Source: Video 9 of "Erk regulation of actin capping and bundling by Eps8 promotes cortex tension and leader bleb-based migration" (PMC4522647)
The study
The authors confine non-adherent human A375 melanoma cells (B-Raf V600E) between uncoated glass and an agarose pad. Under these conditions cells can form one very large, sausage-shaped 'leader bleb' joined to the cell body by a thin neck. They study the actin cortex, the actin-binding protein Eps8 and Erk signalling in such cells.

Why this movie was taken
It follows soluble protein in a cell with a leader bleb. The cell expresses soluble mEos2, which changes from green to red fluorescence when exposed to 405 nm light. A 0.5 s pulse of 405 nm laser light is given in a boxed region of the leader bleb, near but not at the neck. Pseudocolour shows red (photoconverted) mEos2 intensity: blue low, red high. Single panel, central confocal plane; the elongated upper part is the leader bleb, the larger lower part the cell body. Frames are about 130 ms apart; the printed clock runs from -2.07 to 10.03 s, including frames before the pulse. Scale bar 5 µm.

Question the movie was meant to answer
After local photoconversion, where does the red signal go, and how fast, within the bleb and between bleb and cell body?

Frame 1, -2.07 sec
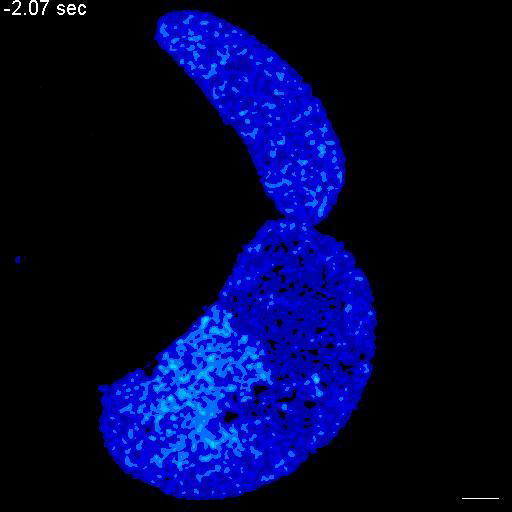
This melanoma cell, squeezed between glass and agarose, has divided itself into two connected compartments: a leader bleb roughly 35 µm long and a larger cell body, joined at a neck where the outline pinches to about 5–6 µm. In such cells, a contractile actomyosin cortex pressurises the cytoplasm, myosin concentrates at the bleb neck (PMC8253594), and the bleb is plasma membrane over its own cortex, filled with cytosol pushed in from the body. Soluble mEos2 has no known binding partner here, so it should report how freely cytosol moves, by diffusion and any bulk flow. The 405 nm pulse will mark molecules in one patch of bleb near the neck; their spread will test whether bleb cytosol mixes freely and whether the neck restricts exchange.

The cell is now at baseline, with only faint red signal throughout, probably from a little already converted mEos2 plus autofluorescence. The bleb's signal is low and fairly even, as expected of cytosol with few large organelles. The body is uneven: a dim, hole-dotted region beneath the neck is probably crowded with organelles that exclude the protein, while the brighter area away from the neck may be the nucleus, which a protein this small can enter, though no nuclear marker confirms it. Continuous signal across the neck suggests an open cytoplasmic connection, but a still frame cannot show exchange.

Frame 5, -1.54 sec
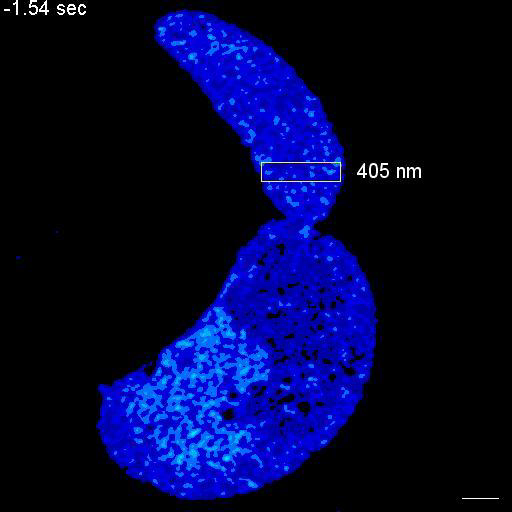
The cell is still at baseline: red mEos2 has not risen in the boxed band or elsewhere, so no conversion is visible yet although the target is now marked. Bleb, neck and body keep their shape over this half second, so any rapid change after the pulse should mainly reflect protein movement rather than the cell deforming. The fine speckle reshuffles in every frame and is mostly detector noise, whereas the brighter and dimmer body regions persist, as does a small dark spot at their border, probably an organelle or vacuole that excludes mEos2.

The target band spans the bleb's width, about 2.5 µm deep and 5 µm from the neck, so net spread should run mainly along the bleb's axis. At diffusion rates typical of small proteins in other cells' cytosol (roughly 10–30 µm²/s), molecules would reach the neck within about a second, but take many seconds to reach the far tip.

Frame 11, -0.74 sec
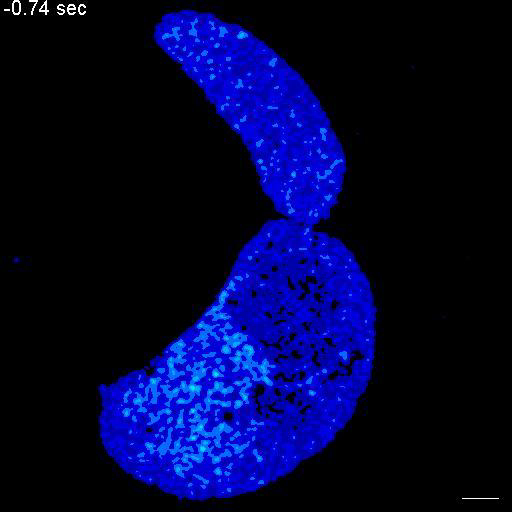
The cell remains at its pre-pulse baseline. Red mEos2 has risen neither in the target band nor elsewhere, although the target marker has now gone, so its disappearance does not show that conversion has happened. With no upward drift over 0.8 s, the imaging light itself is converting little mEos2, and a later rise in the band can be credited to the 405 nm pulse.

The bleb, neck and body keep their outlines, so no net transfer of cytosol large enough to swell or shrink either compartment is visible. Slow or balanced flow could still go unseen, because an evenly distributed protein gives no pattern to follow.

The dim part of the body is packed with small organelles that shut mEos2 out. Noise makes its holes flicker from one frame to the next, but averaging the baseline frames leaves about 60 gaps, each around 1 µm across, and about two-thirds of them stay in the same place. They are probably mitochondria and vesicles, and they would make the protein's path through this region more tortuous than in the bleb.

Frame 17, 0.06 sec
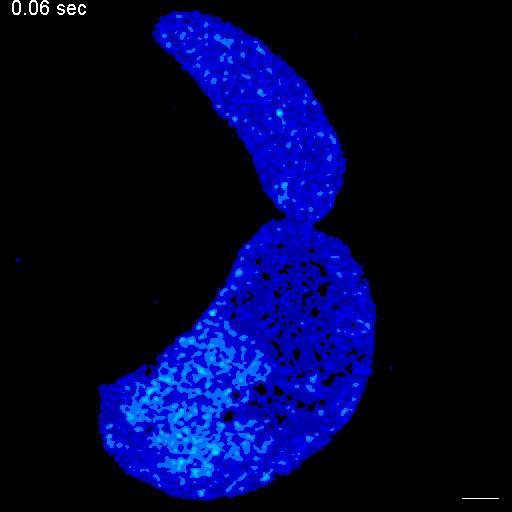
The cell is still at baseline even though the clock has just passed zero. Photoconverted mEos2 has not measurably risen in the target band. The small bright patch at the band's concave side is no bigger than flecks that come and go elsewhere, and the slightly brighter far end of the body is also within frame-to-frame flicker. mEos2 converted in the bleb could not have reached that end so soon by diffusion. Either the 0.5 s pulse has not yet acted or too little protein has converted to see, so spread should be timed from the first visible rise rather than from clock zero.

Bleb, neck and body hold their outlines, giving no sign of a pressure-driven transfer of cytosol between them.

One correction: a second dark spot also persists, on the side of the first nearer the neck, so at least two mEos2-excluding structures, probably vacuoles or other organelles, sit along the border between the brighter and dimmer body regions.

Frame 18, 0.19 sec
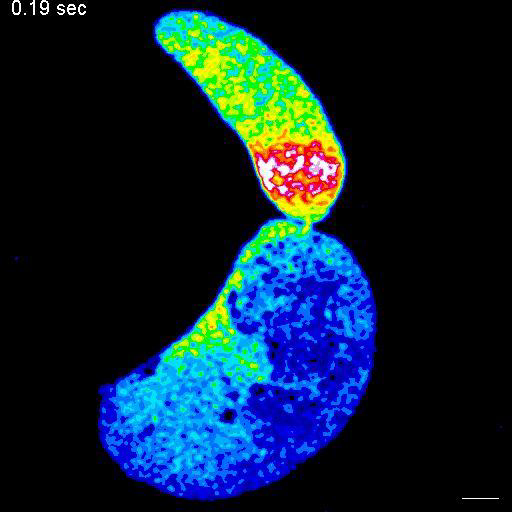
The pulse has now converted mEos2, most strongly in the target band but also in the rest of the bleb and much of the body. Signal peaks in the band, fills the bleb to its far tip, continues through a thread about 1 µm wide at the neck, and runs along the body's concave side to some 25 µm from the neck. The 0.5 s pulse is longer than the clock step, so the clock probably omits it and protein spread during conversion.

Transport alone cannot explain this pattern. At 10–30 µm²/s most molecules would move only about 3–6 µm in 0.5 s, yet the tip lies more than 20 µm away, and already over a third of the cell's new signal is in the body, far more than a 1 µm passage should pass by diffusion. A surge of that size should also have shrunk the bleb, whose outline holds. Relative to baseline, the rise falls off smoothly with distance from the band, toward the tip and, somewhat lower, into the body. Stray 405 nm light converting protein in place is the likeliest cause, although nothing here reports the light itself.

The concave strip is then probably not a flow route but cytosol near the band with few organelles in the way: at equal distance, the organelle-crowded dim region roughly doubles or triples its own baseline too, in proportion to the room it leaves for mEos2.

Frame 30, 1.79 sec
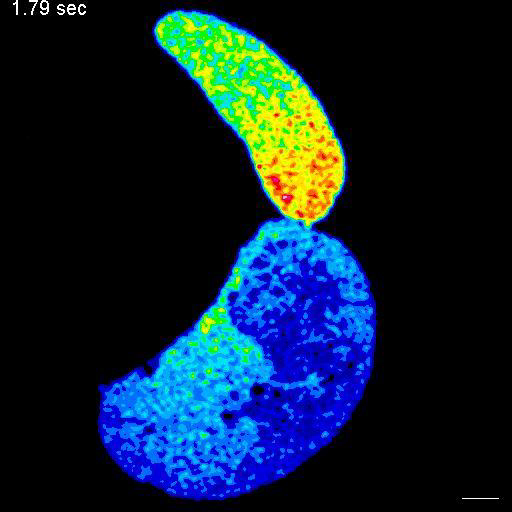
Converted mEos2 is now levelling out within the leader bleb, while the neck holds most of it back from the body. The sharp peak in the target band has lost about half its excess over the bleb's plateau by 1 s. The short stretch toward the neck fills to match it by about 1.4 s, and the tipward edge softens and advances a few micrometres. This looks like free diffusion at roughly 10–15 µm²/s in open cytosol, with the bleb's base acting almost as a closed end. A gradient toward the tip remains, the base standing about 1.5 times brighter.

In the body, the bright strip fades, soonest beside the neck, where it loses almost 30%, leaving a shrinking remnant farther along the concave side and an ever steeper drop in signal across the neck. Its protein probably spread into surrounding cytosol faster than the neck resupplied it, with some bleaching. Sustained bulk flow into the body is unlikely, since it would have kept the strip bright. The orderly, diffusion-like spread after the pulse also fits stray conversion, rather than very fast movement, as the source of the bleb's early far plateau.

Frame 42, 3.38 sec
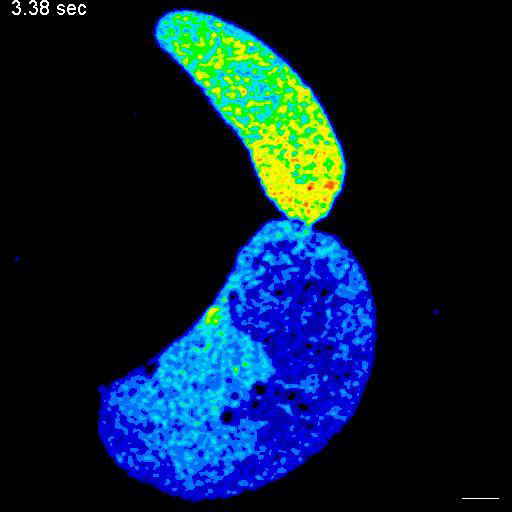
Converted mEos2 keeps spreading through the leader bleb, but more slowly now that the steep peak is gone. The base half dims by about 15% over this 1.6 s and loses most of its brightest patches, while a shallower gradient toward the tip persists. Diffusion at 10–20 µm²/s in a tube this long, closed at both ends, would even out with a time constant of about 6–11 s, so this pace is broadly as expected. The tip has not brightened and in fact dims about 6%, so photobleaching or some leakage through the neck must add to the base's decline.

The neck still holds a sharp step in signal. The body shows no rise and dims about 6% as a whole, including its far end, where spreading could only add protein. That argues against rapid inflow and for bleaching, though a slow leak would be diluted and hidden.

In the body, the strip fades to a faint track that opens into the brighter region. The small bright spot at that opening comes and goes between frames, so it is probably noise over a pocket of accessible cytosol rather than a trapped pool. Signal grades from the strip into the brighter region without a clear step, so the movie does not settle whether that region is nucleus or organelle-poor cytoplasm.

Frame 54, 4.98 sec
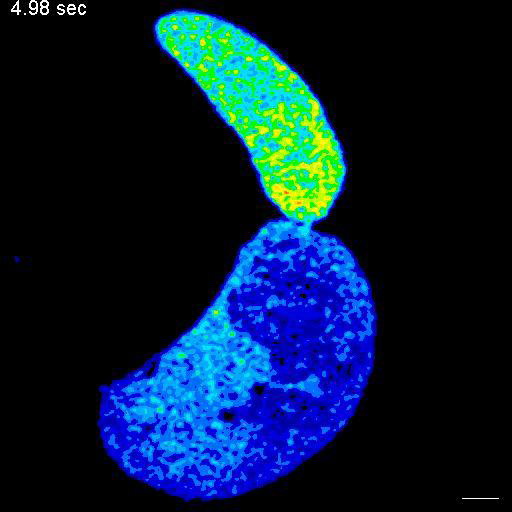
Converted mEos2 is now closer to even along the leader bleb, with the base about a quarter brighter than the tip. The base half keeps losing its brightest signal, and only a patchy, shallow excess remains there. The tip has still not brightened and has dimmed by about another 6%, so redistribution within the bleb cannot account for all of the base's loss. Photobleaching, slow escape through the neck, or both must be removing signal.

The neck still separates two very different concentrations, although a faint thread continues across it. The body shows no rise and again dims about 6%, its far end included, which favours bleaching plus at most a slow leak. A leak diluted into the larger body and offset by bleaching could be missed. Both compartments keep their shape, so no large transfer of cytosol is evident.

The concave strip fades by a further tenth, and what bright flecks remain at its opening flicker from frame to frame, as expected of a freely diffusing pool that has already spread out.

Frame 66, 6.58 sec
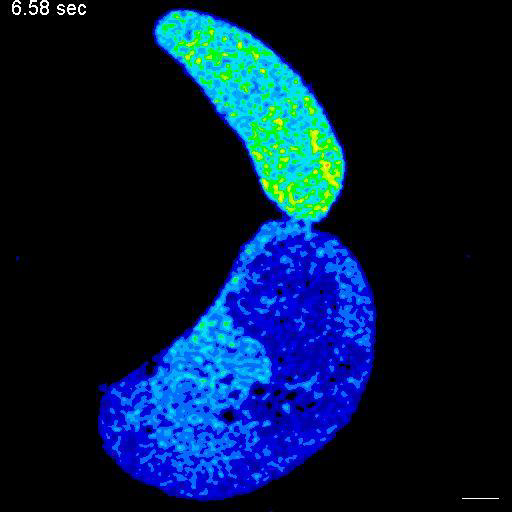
The leader bleb is now losing converted mEos2 signal along its whole length, rather than mainly moving it from base to tip. The base half sheds about 11% over this 1.6 s, leaving a shallow, patchy gradient, while the tip half also dims by about 5%. Mixing alone cannot lower both ends, so bleaching of the red form, escape through the neck, or both must be removing signal.

The body dims too, by about 6% overall, so there is no visible mass arrival from the bleb. The concave strip keeps fading at about the same pace as the base of the bleb, and its junction with the brighter region fades by a few percent, so any leak is too small to hold either up. The sharp step at the neck persists with both compartments' shapes unchanged, as expected if a narrow passage limits diffusion without strong flow.

The brighter region shows a smooth, convex, stable edge against the organelle-crowded part of the body and none of its dense holes, which a nucleus would explain; organelle-poor cytoplasm could look the same.

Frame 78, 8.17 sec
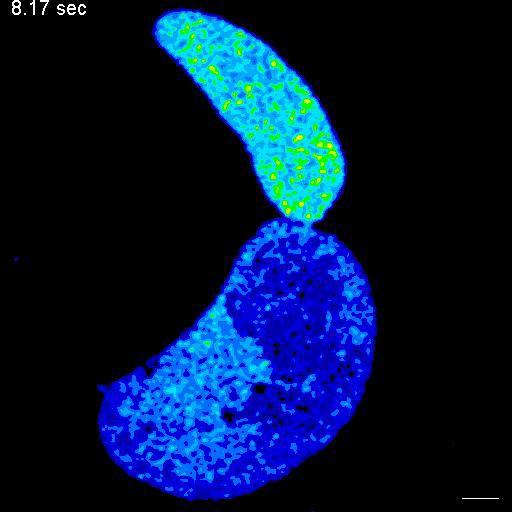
The leader bleb now behaves almost as one well-mixed pool that slowly loses converted mEos2. Its base sheds most of the remaining excess and its tip half also dims, leaving scattered flecks with a bias toward the base of under 10%. About 8 s after the pulse, mixing is thus nearly complete along the whole 35 µm, in line with diffusion at about 10–20 µm²/s.

The step at the neck persists, so exchange between compartments is slower than mixing within the bleb. A rough estimate, using volume times neck length over diffusion coefficient times neck area as for dendritic spines (PMC4255500), and assuming a passage about 1 µm wide and 1–2 µm long, gives some 25–50 s or more for the bleb to empty by diffusion. That would be only a few percent per interval, easily lost once diluted in the body.

The body loses only about 3% while the bleb loses about 9%. If bleaching affects both equally, a small leak may be replacing part of what the body loses, but its signal is close to background. Its brighter region and two dark spots stay put, and both compartments keep their shapes, giving no sign of large cytosol flow.

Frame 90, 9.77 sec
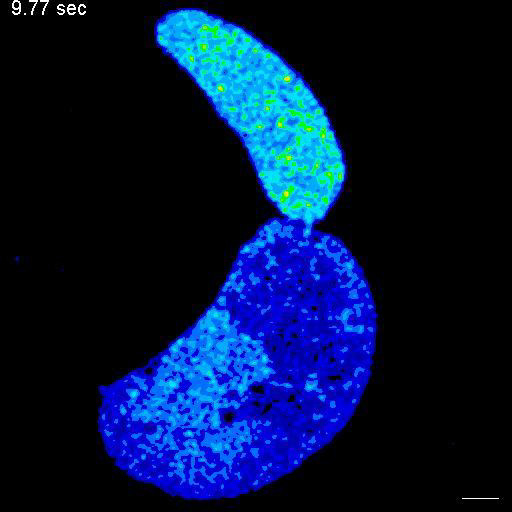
The leader bleb remains one mixed pool that slowly fades, and bleaching now looks like a main cause. Over this 1.6 s it loses about 8% and its brightest flecks thin out, leaving a bias toward the base of only a few percent. The body dims too, by about 5%, its brighter region included. Its mEos2 cannot diffuse up the gradient into the bleb, so bleaching that outpaces any inflow is the simplest explanation, though a slight focus change could contribute.

At the neck, a thread about 1 µm wide still joins the two compartments, with signal between theirs. This suggests a narrow but open passage, although blur from the bleb could add to it. About 10 s after the pulse, the bleb has mixed along its 35 µm length while the step at the neck persists, so the neck limits exchange.

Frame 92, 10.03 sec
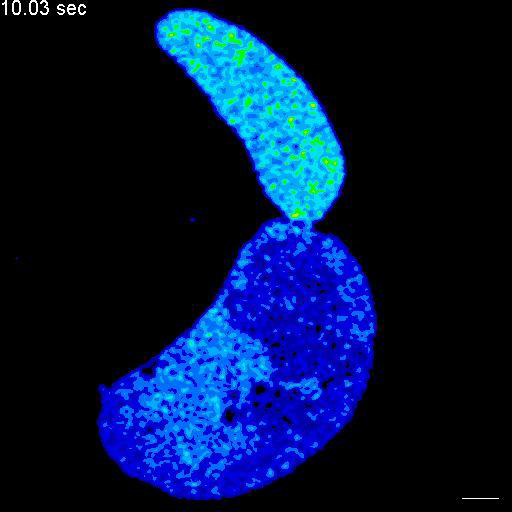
The cell did not visibly change over this last quarter second: the leader bleb stays a nearly uniform pool of converted mEos2, and the neck still separates it from a dimmer body. The bleb's brightest flecks reshuffle from tip to base, as noise over a well-mixed pool would. The thread through the neck looks less distinct in this frame, but its signal flickers by more than this from frame to frame, so it gives no evidence that the passage is closing and cannot measure flow.

A small patch of brighter signal persists within the dim region, beyond the dark spots, probably a pocket of cytoplasm more open to mEos2.

The body's brighter region is level over this quarter second, too short for slow fading to show. Since shortly after the pulse the bleb has lost about 45% of its signal and the body about 30%. Bleaching acting on both compartments explains most of this, and leakage through the neck can account for at most part of the bleb's extra loss.

Overall, bleb cytosol mixes within about 10 s, while the narrow neck probably slows exchange with the body well beyond that, with no sign of strong sustained flow between them.

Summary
The melanoma cell keeps a leader bleb about 35 µm long and a larger body, joined at a neck whose open passage is probably only about 1 µm wide. Contractile cortex is known to pressurise cytosol in such cells; here soluble mEos2 reports how that cytosol mixes. From -2.07 to 0.06 s the cell is at baseline, with weak signal. At 0.19 s converted mEos2 peaks in the target band but is already raised to the bleb tip and through much of the body, over a third of the gain lying beyond the neck. This falls off smoothly with distance and is too far and too much for movement in 0.5 s, so stray conversion is likely. By 1.79 s the peak has collapsed and the body's concave strip is fading. The base is about 1.35 times brighter than the tip at 3.38 s, 1.15 times at 6.58 s and almost equal at 10.03 s, consistent with diffusion at roughly 10–20 µm²/s. Meanwhile the bleb loses about 45% of its signal and the body about 30%, mostly through bleaching, and the bleb stays brighter. Both compartments hold their shape.

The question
Converted mEos2 spreads through the whole bleb: the band's peak loses about half its excess by 1 s and levels become nearly even in 8–10 s (0.19, 1.79, 3.38, 6.58 and 10.03 s). The movie answers this part clearly, apart from the early tip signal, which is probably stray conversion. Exchange with the body is answered only partly. The body's signal is highest in the first frame after the pulse (0.19 s) and then only falls, its far end included, while the step at the neck persists to 10.03 s. No arrival of protein from the bleb can therefore be shown. The neck seems to slow exchange well below mixing within the bleb; its size suggests emptying over some 25–50 s or more. Bleaching, dilution and stray conversion prevent a measured rate.

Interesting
1. The body's concave strip is bright at 0.19 s, then fades. Compared with each region's own baseline, the dim region at the same distance rises nearly as much, so the strip probably marks accessible cytosol close to the pulse rather than a flow route (moderate confidence). Repeat with the pulse beyond the tip, outside the cell, and in a fixed cell to measure stray light.

2. The dim part of the body holds dozens of small gaps that stay in place, probably organelles, beside a brighter mEos2 region with a convex edge, best seen at 6.58 s. The pattern precedes conversion, so organelle exclusion is likely (moderate confidence); whether the bright region is nucleus or open cytoplasm is unresolved. Nuclear, mitochondrial and ER labels would tell.

3. Bleb, neck and body hold their shape for 12 s without visible sustained inflow. Pressure may be nearly balanced across the neck, with cortex supporting the constriction (low to moderate confidence). Cutting the bleb cortex by laser or inhibiting myosin while tracking tracer particles would test this.

